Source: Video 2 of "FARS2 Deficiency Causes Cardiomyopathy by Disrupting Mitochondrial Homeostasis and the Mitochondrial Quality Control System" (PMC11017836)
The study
FARS2 is the mitochondrial phenylalanyl-tRNA synthetase, an enzyme used in making proteins inside mitochondria. The authors found FARS2 variants in patients with hypertrophic cardiomyopathy and study the gene's role in the heart using mice, cultured rat heart cells and zebrafish. In zebrafish they knock down fars2 with two different morpholinos (fars2-ATG-MO and fars2-EI3I-MO) and compare with a control morpholino.

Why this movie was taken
It is the control of a set of three zebrafish movies (Videos 2 to 4). It shows one living embryo injected with the control morpholino (blue label "control-MO"), at 50 hours post-fertilization. It is a single colour view, apparently transmitted light, with black bars at both sides; no fluorescent marker is mentioned and the dark patches are not a reporter. The file has 336 frames, of which about 197 are distinct, so some frames repeat. Frame interval and scale are not given, and no clock or scale bar is visible.

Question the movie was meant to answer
What do the body, the heart region, the heartbeat and the blood circulation look like in a control-injected embryo at this stage?

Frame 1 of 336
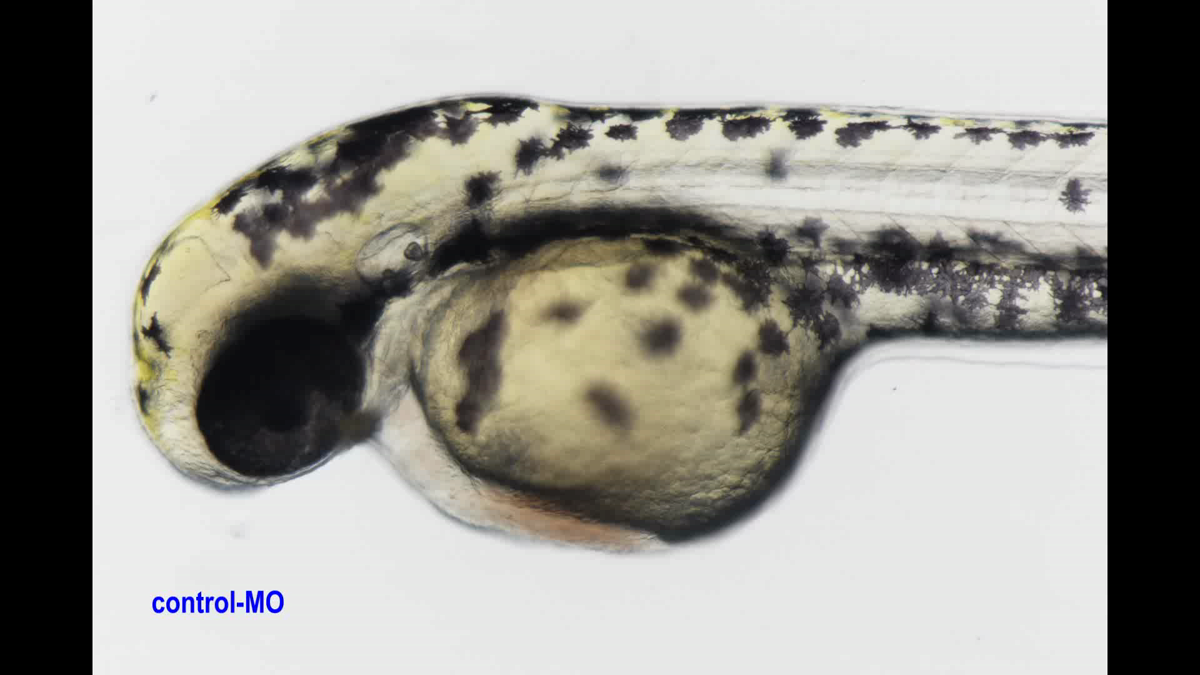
This is a zebrafish embryo at 50 hours post-fertilization, old enough for its looped, two-chambered heart to drive blood through the body. The heart lies in the pericardial cavity, below and behind the eye against the front of the yolk. Known anatomy has venous blood sweeping over the yolk in the common cardinal veins to the atrium, then passing through the ventricle and outflow tract to the gill arches and aorta. Fars2 loads phenylalanine onto mitochondrial tRNA, so mitochondria need it to make their own respiratory-chain subunits, and beating muscle depends heavily on that ATP. The control morpholino should leave fars2 working, giving the baseline for the knockdowns. Embryos this small get oxygen largely by diffusion, so even a failing heart can be watched in a living animal.

Development looks on schedule: the trunk is straight, the retina is heavily pigmented, the ear holds an otolith, and melanophores line the back and spread over the yolk. The pericardium fits closely between head and yolk, with no obvious fluid swelling. Haemoglobin tints the lower front margin of the yolk, so red cells have formed and are probably in the venous return to the heart. A single frame cannot show whether the heart is beating or the blood moving.

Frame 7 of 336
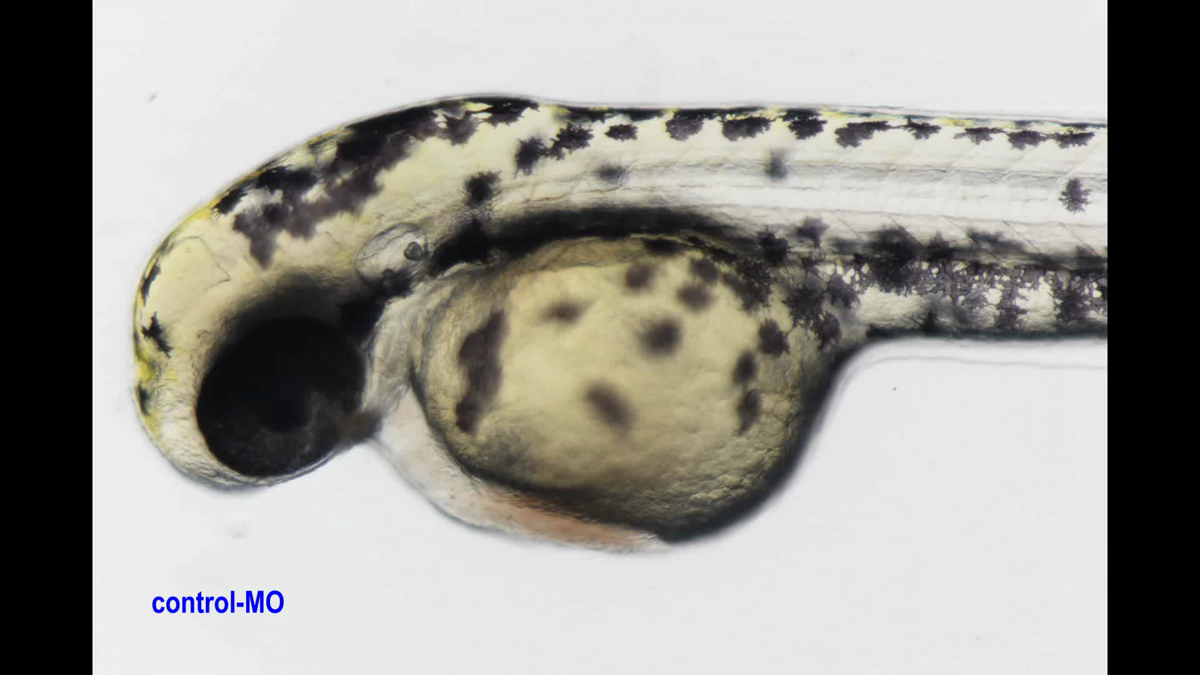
The heart shows no new moment of its beat over this interval. The same instant appears to be held, merely becoming better defined, so neither contraction nor a pause can be read from it. Haemoglobin tints two places in the heart: a blush at the end toward the eye and gill arches, probably the ventricle, and a fainter one at the yolk end, probably the atrium next to the incoming veins.

The red-cell-rich strip along the lower front of the yolk keeps its tint and width, as it must if no time has passed, so it says nothing about flow. The trunk, eye and melanophores are likewise unchanged. Moving blood and standing blood would look alike here, and the first new view of the embryo is needed to tell them apart.

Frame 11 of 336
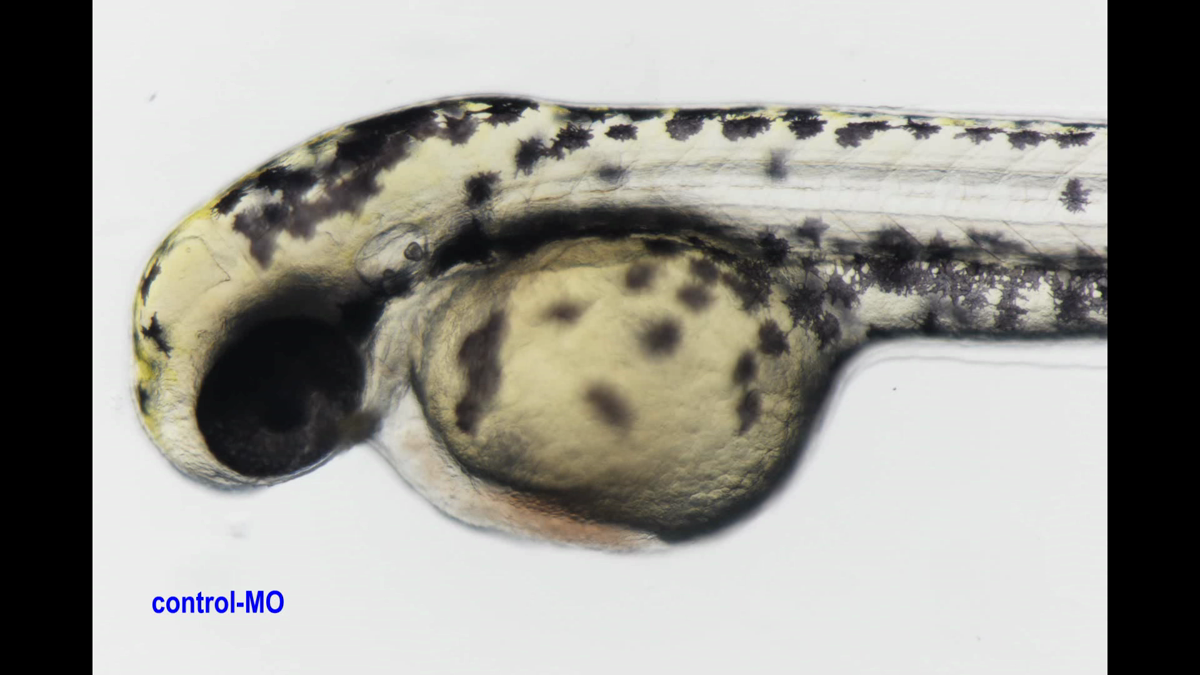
The heart has moved to another phase of its beat, and blood is circulating through the trunk. The haemoglobin blush at the gill end of the heart fades in one step, while a compact patch in the middle and a broader blush at the yolk end, next to the venous strip, become stronger. Since blood enters from the yolk side and leaves toward the gill arches, the likely reading is that the ventricle has ejected its blood while the atrium refills. The strip pales very slightly, as expected if its blood passes into the atrium. The chamber borders are faint, and the patches need not be the same red cells.

At the same step the grainy pattern of red cells is replaced along two parallel lines just below the notochord, where the dorsal aorta and, beneath it, the cardinal vein should run, while the muscle above stays nearly the same. Standing blood would keep its pattern, so red cells are moving there, though the interval is too long to follow any one cell or its direction. The outer pericardial contour barely changes, as expected if the chambers exchange volume within a snug cavity.

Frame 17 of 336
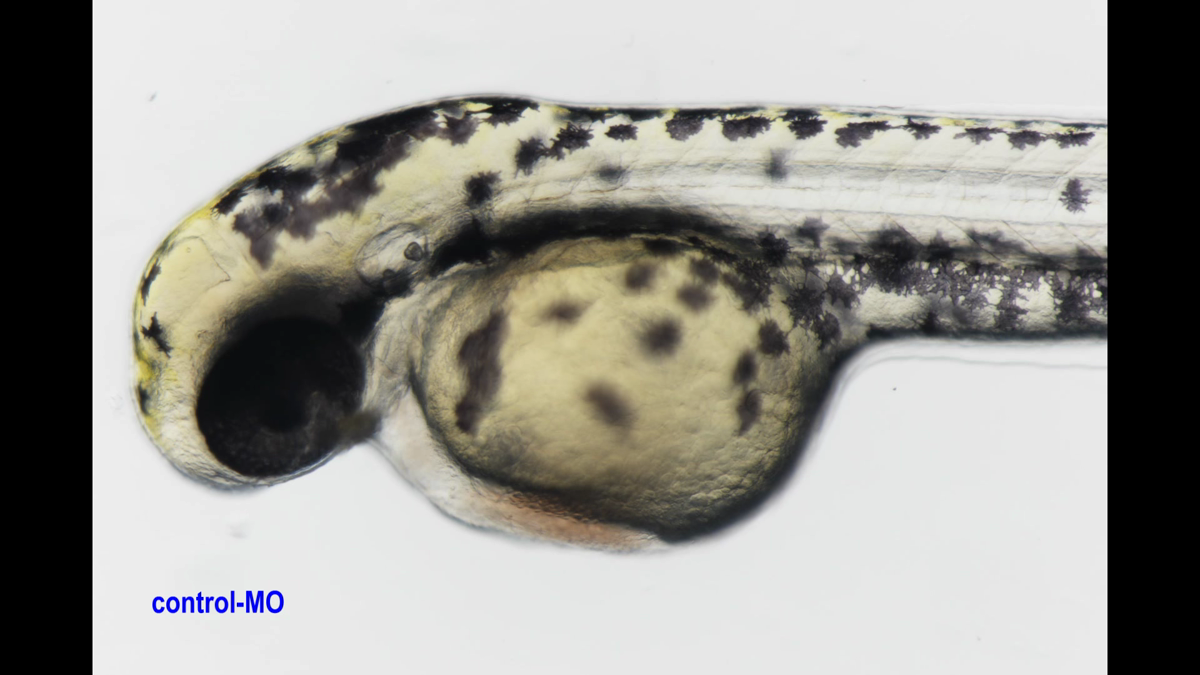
The heart has moved into the opposite phase of its beat, with the atrium probably emptied into the ventricle. The blush at the yolk end of the heart, near the venous strip, clears almost completely and leaves paler tissue there, while the blush at the gill end returns to about the strength it had at the start. This reverses the earlier shift and supports a repeating exchange of blood between chambers rather than a one-way drift of red cells. The chamber walls are indistinct, so ventricular filling is inferred from where the blood lies.

The red-cell strip under the yolk regains a little tint, and its end nearest the heart stands out more sharply against the cleared tissue. That fits venous blood collecting at the inflow while the atrium is contracted. Red cells in the two vessels below the notochord are again rearranged while the muscle beside them is not, so the trunk is perfused as well. The pericardial outline stays snug. With no known frame interval, the change gives no heart rate.

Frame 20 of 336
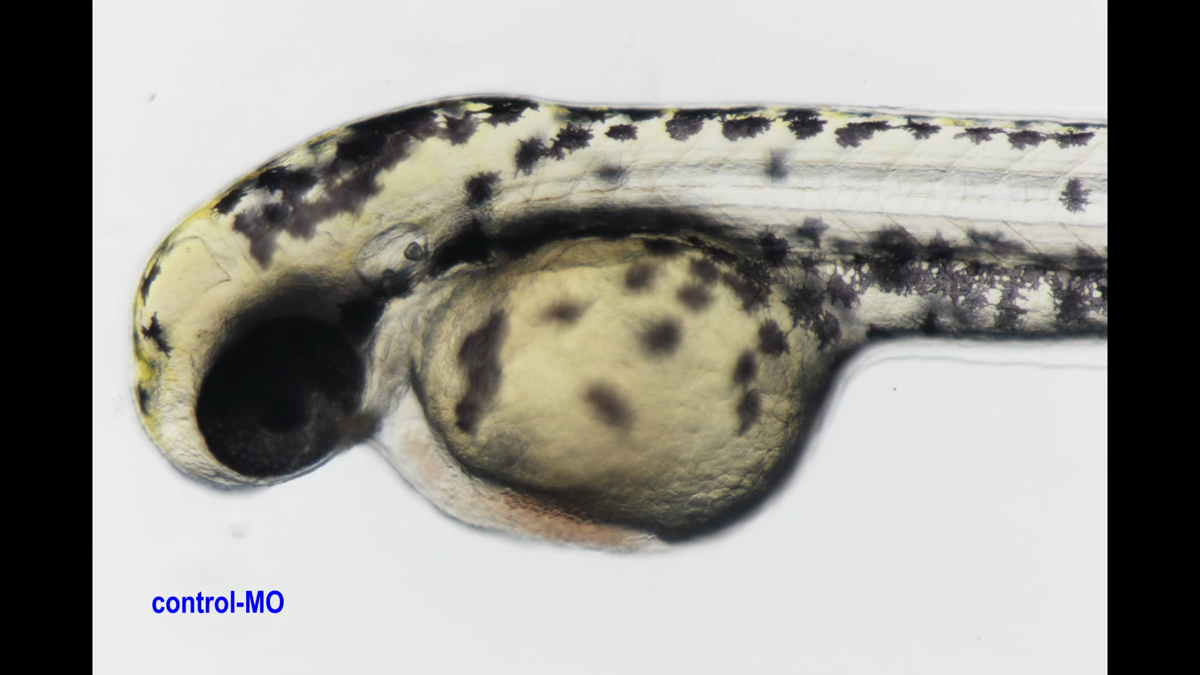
The atrium has probably refilled while the ventricle has ejected, so the heart is back near the phase it showed at frame 11. The haemoglobin blush at the gill end fades again, and blood gathers as a compact patch in the middle of the heart and as a strong blush at the yolk end, which had been almost clear. Meanwhile the red-cell-rich strip under the yolk pales, mostly close to the heart, and its remaining tint looks grainier. Gain at the yolk end with a loss from the strip fits venous blood passing into a relaxing atrium.

The strip therefore pulses with the beat rather than acting as a constant supply. It may include the sinus venosus, although no wall separates this from the yolk veins here. The middle patch could be the last blood in a narrowed ventricle or blood at the passage between the chambers. The return to the earlier state supports a cyclic heartbeat, while the pericardium stays snug.

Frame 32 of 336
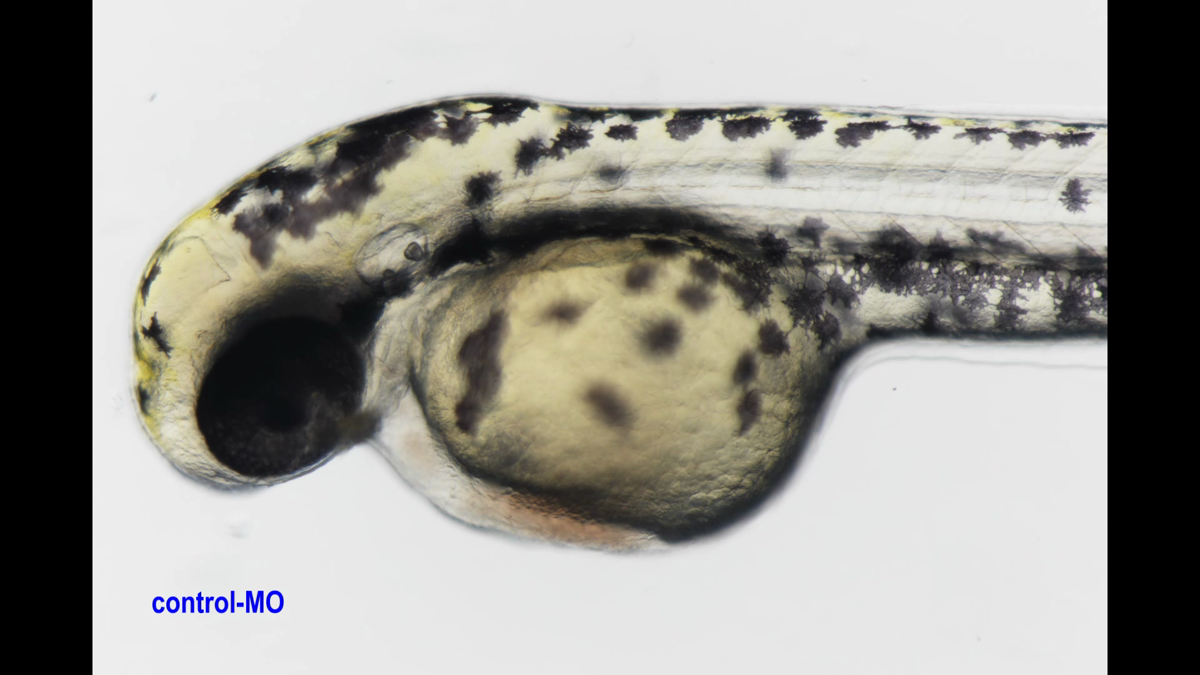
The atrium has probably emptied forward again, leaving blood in the middle of the heart while the veins recharge. The blush at the yolk end, strong at the start, clears in a single step, and what remains is a rounded patch in the middle with a modest return of the blush at the gill end. Over the same step the red-cell strip under the yolk regains a fuller, more even tint. Less blood in the atrial region with more in the veins behind it is what an atrium would produce by contracting while venous return continues. Redistribution of red cells within a chamber could look similar, since I see no wall closing inward.

The yolk end clears as it did at frame 17, but the blush near the gills is weaker this time. The heart has therefore been caught at a somewhat different moment of the same half of the beat, so the interval between the two does not measure a beat. Red cells below the notochord are rearranged at the same step, so the trunk is still receiving blood. The pericardium remains snug, with no sign of fluid accumulating.

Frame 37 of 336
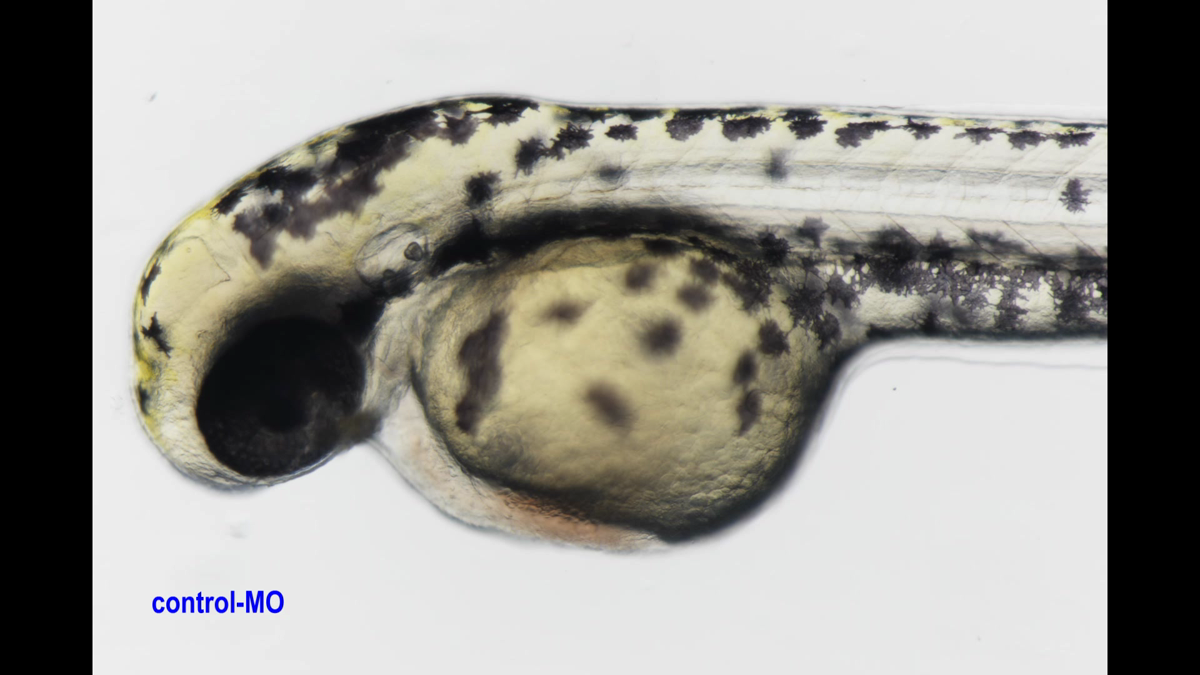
The inflow side of the heart is passing blood forward, probably into an atrium that is relaxing and filling. The red-cell strip under the yolk, full and evenly tinted at the start, pales in one step, and its remaining tint looks grainier and lies closer to the yolk. At the same step the yolk end of the heart, pale before, becomes strongly tinted. The strip showed this state earlier and then refilled, so its second paling is good support for rhythmic discharge rather than slow drainage.

The middle of the heart keeps about as much blood as before, now joined to the blush at the yolk end, and the gill end is unchanged. The clearest gain is therefore in the atrial region next to the veins, and the ventricle shows no clear filling or emptying. The strip loses only about a tenth of its tint and never clears, so the veins keep most of their blood through the beat. The pericardium stays snug, so this exchange occurs without visible swelling.

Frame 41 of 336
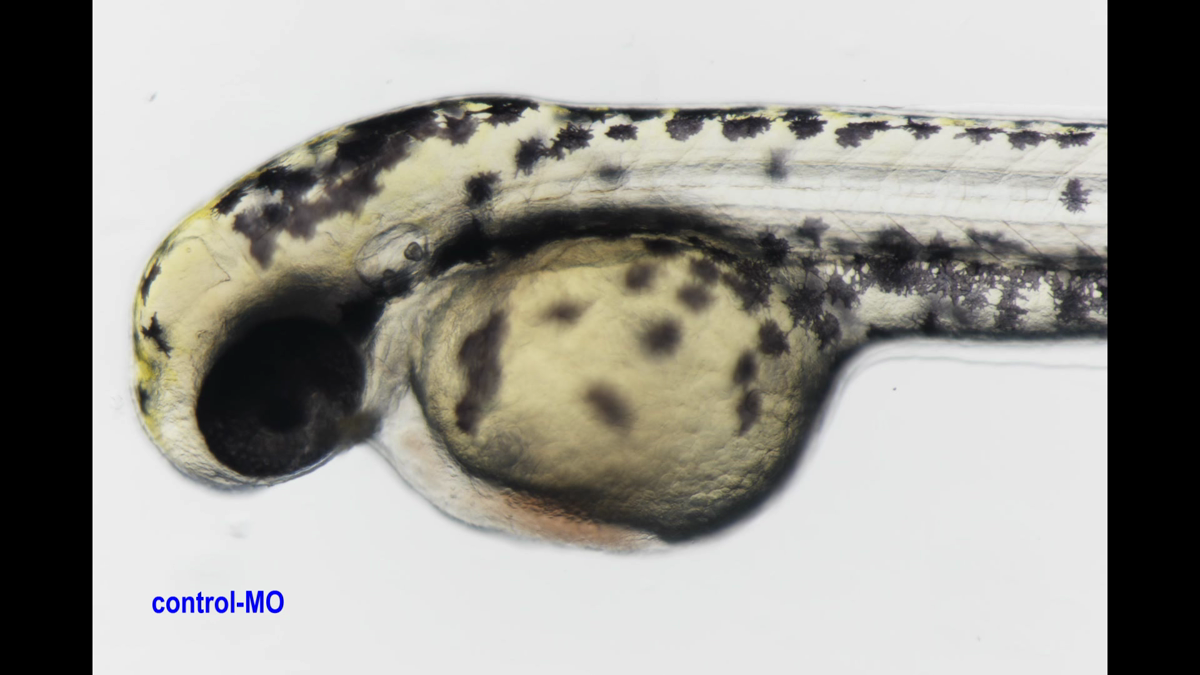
The atrium has probably given up part of its blood, while what remains in the heart draws together in the middle. In one step the blush at the yolk end weakens, the streaky patch in the middle becomes rounder, and the faint blush at the gill end fades further. Blood leaving the atrium toward a ventricle that is still small would fit, although the same red cells could be redistributing around the passage between the two chambers.

The red-cell strip under the yolk regains a little tint, as expected if venous blood starts to collect once the atrium stops taking it in. Little change appears before or after the single step. Since one instant is held on screen for several frames, this cannot be read as a pause in the beat. The pericardium remains snug.

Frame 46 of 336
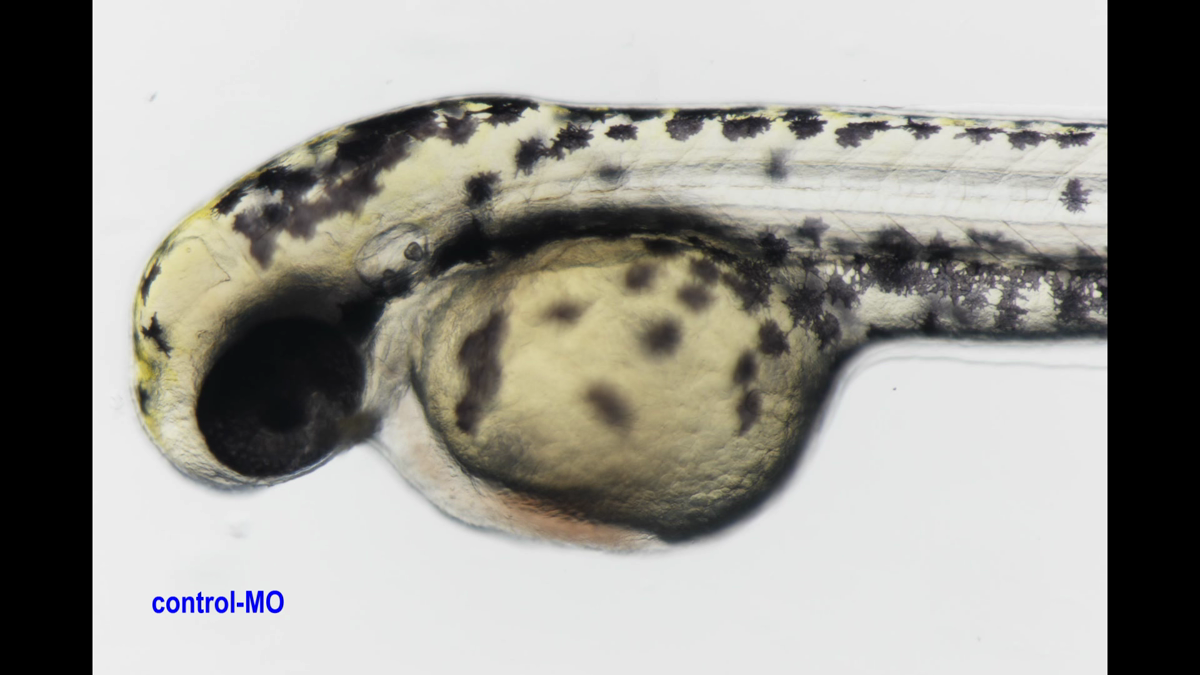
The atrium has probably taken in blood again while the ventricle widens. The compact patch in the middle of the heart holds for most of the interval, then in one late step becomes paler and more diffuse, with a stronger blush at the yolk end and a returning one at the gill end. At the same step the red-cell strip loses some tint and looks streakier, lying closer to the yolk. Venous blood passing into the atrial region explains the strip and the yolk end together.

The spread toward the gills could be a relaxing ventricle opening to receive blood, or red cells dispersing within one chamber. Both ends are tinted at once here, so the two chambers are not perfect opposites: in a heart that conducts from atrium to ventricle, their filling overlaps for part of each beat. Neither chamber wall can be traced. The pericardial outline does not visibly change, so the shift stays within the heart region.

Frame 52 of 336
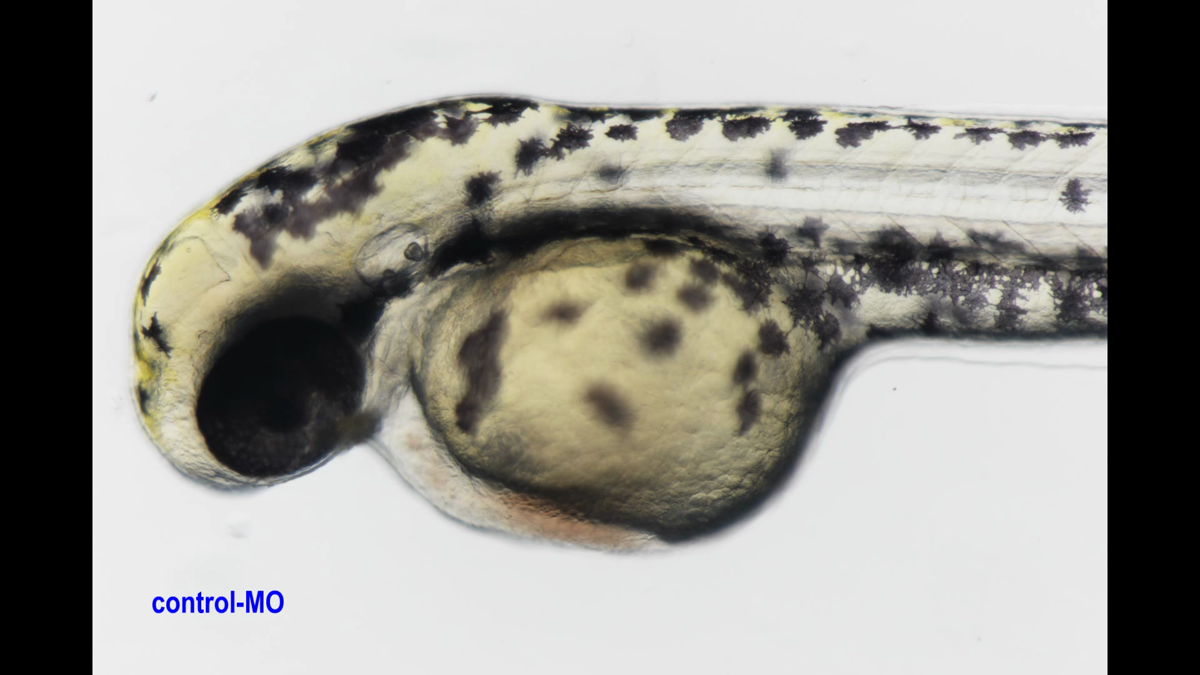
The ventricle has probably ejected while the atrium remains filled. For most of the interval the heart is held in its previous state, with diffuse blush at both ends. In one late step the blush at the gill end fades, leaving pale tissue there, and blood concentrates into a compact patch in the middle with a second patch at the yolk end, which stays as strongly tinted as before. A ventricle squeezing its blood toward the gill arches would clear the gill end and leave the last red cells in a narrowed lumen.

This resembles the distribution that followed the first abrupt fade, so a similar phase has returned, supporting a repeating beat. Red cells dispersing within one chamber remain possible because no wall can be followed. The red-cell strip hardly changes, so the atrium is neither clearly drawing on it nor pushing blood back. Red cells in the vessels below the notochord are rearranged at the same step. The pericardium stays snug.

